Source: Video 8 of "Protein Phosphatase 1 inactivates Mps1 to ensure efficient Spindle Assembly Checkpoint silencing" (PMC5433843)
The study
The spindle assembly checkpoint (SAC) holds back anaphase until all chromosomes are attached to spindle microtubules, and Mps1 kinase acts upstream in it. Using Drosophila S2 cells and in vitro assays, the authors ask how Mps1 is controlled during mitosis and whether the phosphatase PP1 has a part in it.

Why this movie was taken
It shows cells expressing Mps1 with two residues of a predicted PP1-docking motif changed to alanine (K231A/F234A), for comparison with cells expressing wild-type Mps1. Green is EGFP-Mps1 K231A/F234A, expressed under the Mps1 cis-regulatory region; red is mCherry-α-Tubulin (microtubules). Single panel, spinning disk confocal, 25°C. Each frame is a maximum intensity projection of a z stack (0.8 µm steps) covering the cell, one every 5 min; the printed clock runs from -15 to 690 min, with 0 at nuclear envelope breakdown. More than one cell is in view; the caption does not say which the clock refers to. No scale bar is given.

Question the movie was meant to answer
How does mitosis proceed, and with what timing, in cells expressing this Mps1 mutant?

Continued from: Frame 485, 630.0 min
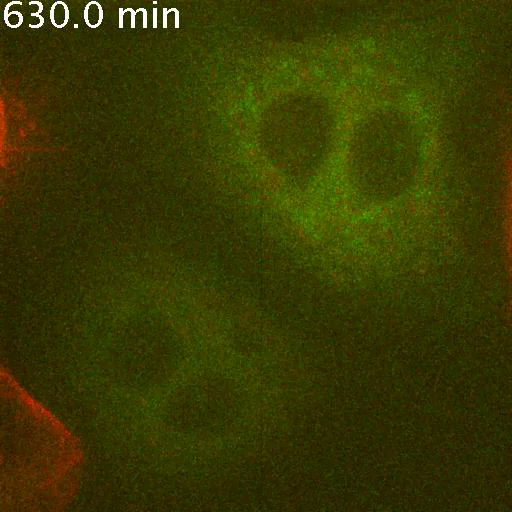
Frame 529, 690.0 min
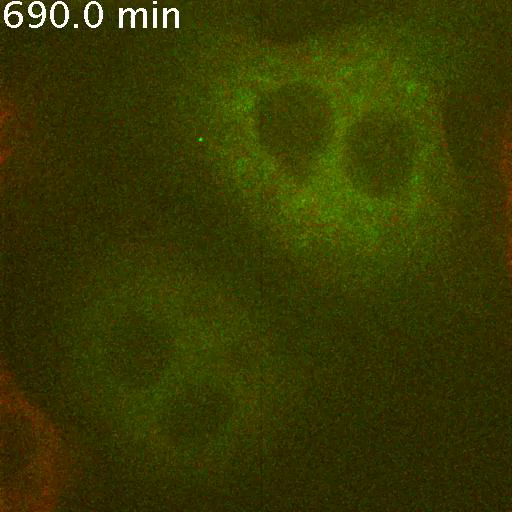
Both binucleate-looking cells end the movie in interphase, 515 min after the upper cell entered anaphase. Their nuclei still exclude mutant Mps1, and no centrosomal tubulin focus or kinetochore dots return. The isolated bright speck beside the upper cell at 690 min appears in one frame only, so it is not evidence of Mps1 recruitment.

The upper cell's tapered nucleus repeatedly shows a small rounded zone at its tip, partly set off by a notch at 650 and 670 min, then merges into a smooth taper by 690 min. A lobe or a closely apposed micronucleus remains possible. The lower cell's small protein-excluding zone is clearest at 650 min and no longer distinct at the end. The tubulin-rich cells at the field's edge retract and lose their sharp microtubule margins.

Overall, mutant Mps1 reached kinetochores, stayed on aligned chromosomes, left gradually and was nearly gone before a late anaphase. In other work S2 cells pass from envelope breakdown to telophase in 40–50 min (PMC3080273), but the companion wild-type Mps1 cells take about 98–108 min to anaphase, so they are the fairer comparison. The mutant cell is slower than both, which fits slow checkpoint silencing, though one timed cell cannot establish PP1's role.

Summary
The checkpoint holds anaphase while kinetochores signal through Mps1. The upper cell is in prophase at -15 min. Its nuclear envelope breaks down at 0 min, and mutant Mps1 promptly loads onto kinetochores. The spindle becomes bipolar by 25 min. One stray sister pair, bright with Mps1, is linked to a pole by a thin fibre at 30 min and is no longer separate by 50 min, but the aligned cell then holds for two more hours with Mps1 on both plate faces. Those dots stay bright to about 100 min, fade to half by about 135 min and to near background by 165 min, and anaphase begins between 170 and 175 min. Exit is then quick: the chromatin is compact near the poles by 185 min and round nuclei re-form by 195–215 min. No furrow appears. The two nuclei gather around one tubulin focus by 230 min, and the focus disperses by 295 min. The neighbour, already in mitosis at the start, loses its dots by 15 min, enters anaphase by 20 min and also looks binucleate. Both cells remain in interphase to 690 min.

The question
The movie answers this partly. In the one cell timed from envelope breakdown, mitosis proceeds in normal order but slowly: anaphase comes 170–175 min after breakdown, mostly after alignment. The key frames are 0 min (loading), 50–100 min (aligned plate keeping bright Mps1), 100–165 min (gradual Mps1 loss) and 170–175 min (anaphase). In the companion wild-type Mps1 movies, the two timed cells reach anaphase at about 98–105 and 106–108 min. One of those cells kept a stray chromosome at a pole for about an hour; the other was aligned by about 21 min and still kept Mps1 on its plate for about an hour. Retention on aligned kinetochores is therefore not unique to the mutant; what differs is how long it lasts, and both genotypes lose Mps1 gradually before anaphase. This fits delayed checkpoint silencing. A companion cell with the same mutant but depleted of the checkpoint protein BubR1 enters anaphase after about half an hour, which supports a delay that depends on the checkpoint. A few cells filmed at different intervals cannot show that lost PP1 docking caused it. Attachment quality, Mps1 activity and PP1 are unmeasured, and the neighbour's mitotic duration is unknown.

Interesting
1. Both cells apparently fail cytokinesis, but so does a timed wild-type Mps1 cell that spent about 100 min in mitosis, while the BubR1-depleted mutant cell, with a short mitosis, furrows and forms a midbody. The mutant is therefore neither needed nor sufficient. Long mitosis is one explanation; flattening on concanavalin A and light exposure are others, since both can disturb S2 division (PMC3080273). Confidence is high that the upper cell shows no furrow, moderate for binucleation in the neighbour, and low for any cause. Membrane and myosin markers, with wild-type cells held equally long in mitosis, would test this.

2. Interphase nuclei exclude mutant Mps1, and at -5 min nuclear tubulin matches the cytoplasm while Mps1 there stays low. Wild-type Mps1 is excluded too, so the PP1-docking motif is not responsible. Human Mps1 is kept out of interphase nuclei by Crm1-dependent export (PMC4373099), and something similar could act here. Exclusion is clear; selective entry rests on one time point. Test with export inhibitors and faster imaging beside an inert protein of similar size.

3. After exit, two tubulin foci merge between the converging nuclei and persist until about 295 min, 2 h after anaphase. In the wild-type cell, tubulin masses beside the nuclei also merge and last about as long, so slow centrosome inactivation probably belongs to these cells or to their long mitosis rather than to the mutant. The merging is well supported; the foci's identity and the cause are uncertain. Test with centriole and pericentriolar markers, dynein depletion and cells with a short mitosis.

